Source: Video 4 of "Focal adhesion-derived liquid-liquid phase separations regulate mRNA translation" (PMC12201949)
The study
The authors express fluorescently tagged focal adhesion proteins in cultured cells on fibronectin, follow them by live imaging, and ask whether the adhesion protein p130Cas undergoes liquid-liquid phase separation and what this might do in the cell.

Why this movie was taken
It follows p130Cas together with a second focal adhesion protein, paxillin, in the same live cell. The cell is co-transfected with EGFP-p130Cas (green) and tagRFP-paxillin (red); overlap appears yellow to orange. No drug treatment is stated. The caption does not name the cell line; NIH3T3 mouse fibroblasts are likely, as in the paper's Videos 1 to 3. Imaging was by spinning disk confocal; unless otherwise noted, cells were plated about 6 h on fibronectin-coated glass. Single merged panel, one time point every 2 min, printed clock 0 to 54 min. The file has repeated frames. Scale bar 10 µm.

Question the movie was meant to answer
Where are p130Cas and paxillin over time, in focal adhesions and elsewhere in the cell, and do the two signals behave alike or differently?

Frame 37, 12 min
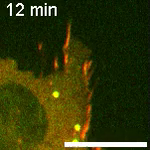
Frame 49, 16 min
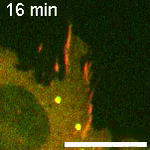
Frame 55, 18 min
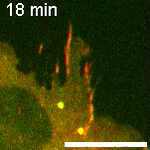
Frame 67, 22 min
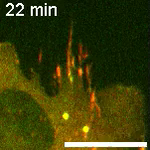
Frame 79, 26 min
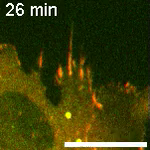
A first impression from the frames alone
Small p130Cas/paxillin bodies meet and part without lasting fusion. Seen: two bodies converge, appear as one larger bright body at 10 min, and are two again at 12 min. A second pair touches at 36 min as two resolved round bodies and is apart at 38 min. Established: simple low-viscosity droplets usually coalesce on contact. Inference: the bodies may have a surface barrier, gel-like material, a membrane or slow coalescence, or they may have passed at different depths. This bears directly on whether they are liquid in cells, and it contrasts with the larger bilobed body that became single.

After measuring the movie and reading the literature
Adhesion-protein droplets meet and part before fusing
Two pairs of small p130Cas droplets came together in the image and separated again, and a third pair, in the paper's own fusion movie, did so about six times before merging within 30 seconds, but flattened images cannot show whether any early meeting was a true contact.

Whether these bodies truly touched cannot be tested: the movies have no depth information. What can be said is what happens in the flat image.

Both reported meetings (2 of 2) are there. The 168 frames are 28 time points shown six times, so each meeting is one snapshot. At 10 min one clipped body replaces two, and at 12 min there are two again, the upper unchanged in size. Its shape fits an ellipse and two overlapping discs about equally. At 36 min the second pair is two discs 0.72-0.74 um apart in both colours, joined at low thresholds and resolved at high ones. It is apart at 38 min. A larger bilobed body in the same movie becomes single between 38 and 40 min.

The authors' own fusion movie, Video 2, gives the best comparison, with 30 s steps. One pair joins at 55.0 min, separates to as much as 2.8 um, and then joins and parts again. The number of partings is 6 at thresholds from 430 to 600 and 7 at 650-700, but only 2 at the lowest. From about 73 min it stays joined, and it becomes round between 76.0 and 76.5 min. Other movies do not extend this: Video 1 gave 0 of 3, Video 3 depended on threshold, and Video 5 showed none. Generality is therefore not shown.

The comparison does change the reading. A pair that parts can still fuse, so parting is not evidence that the bodies cannot coalesce, and rounding in 30 s or less argues against a gel for that pair. The published bleaching recovery of 9.4 s agrees. What is long is the time from first joining to fusion. Two causes are about equally likely. The bodies may touch and need a rare event to open a neck, or they may pass at different heights. Two results favour the second. The Methods state that planes were combined for representation, with droplets imaged 2-3 um above adhesions. And the near pair showed no shared direction of motion, median cosine 0.00, although its relative steps were smaller (0.23 against 0.39 um), as confinement could also produce.

The paper reports fusion and plots the slow approach in Fig 1C, but I did not find the failed meetings described. Delayed or arrested coalescence is known in nucleoli, FUS droplets and simulations. What remains new is modest: repeated meetings of one p130Cas pair before a fast fusion, and two similar meetings in this movie. Fast z-stacks would decide.

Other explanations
1. Projection only, no contact before the final approach (about 50%). For: combined planes in Methods; no coupling; discs look undisturbed at 36 min. Against: the Video 2 pair stays mostly within about 1.9 um for 15 min before fusing, and its relative steps are smaller near than far (median 0.23 and 0.39 um per 30 s), which confinement could also give.
2. True contact with an interface barrier or slow film drainage (about 25%). For: long delay, fast rounding. Against: contact not shown.
3. Confinement or tracks in the cytoplasm hold bodies side by side and keep them apart (about 15%). For: smaller steps when near. Against: nothing shows the cytoskeleton.
4. Gel or slow material (about 5%). For: exchange falls to 26% mobile by 24 h. Against: rounding within 30 s in Video 2; left body single within 2 min.
5. Membrane-bound vesicles (about 3%). Against: hexanediol loss and rapid FRAP in the paper. No membrane marker.
6. For the 10 min event only, fusion then fission (about 10%). For: one elongated mass fits nearly as well as two discs. Against: body size is unchanged, 34 to 33 px.

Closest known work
Nearest: PMC12201949 (source, opened): fusion of the same kind of body, with a slow approach plotted. Left as new: the count of joinings and partings of one pair before fusion, and the contrast between long delay and fast rounding.
PMC6879204 (opened, passages): human nucleoli move in a correlated way before coalescence and take hours to round; here no correlation was measured and rounding is fast.
PMC8791637 (opened, passages): p130Cas and FAK droplets in vitro exchange with a slow or immobile part; cites actin as a barrier to condensate fusion elsewhere; pair encounters not found in the passages.
PMC11788481 (opened, passages): simulated kinetic arrest of condensates.
PMC8811844 (opened, passages): arrested coalescence of FUS droplets in vitro.
PMC8316449 (abstract only): surfactant-like clients stop growth in a model.

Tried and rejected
Repeated file frames as extra evidence: rejected. Fusion from intensity: impossible, clipped. Fusion from shape at 10 min: ambiguous. Colour offset creating a false pair at 36 min: rejected, centres agree within about 0.5 px. Coupled motion of the near pair: tested, no support; my earlier reading of the smaller change in separation (0.14 near, 0.40 um far) as coupling is withdrawn. Small size as the reason for not fusing: not supported, since the Video 2 pair is small and fuses. Threshold artefact in Video 2: partings hold from 430 to 700 but fall to 2 at 400. Two-disc fits in Video 2 have high residuals (49-93), partly from bright neighbours in the window; only blob counts and approximate distances are used. Video 3 encounters: not robust. Video 1 and 5: no case, which counts against generality.

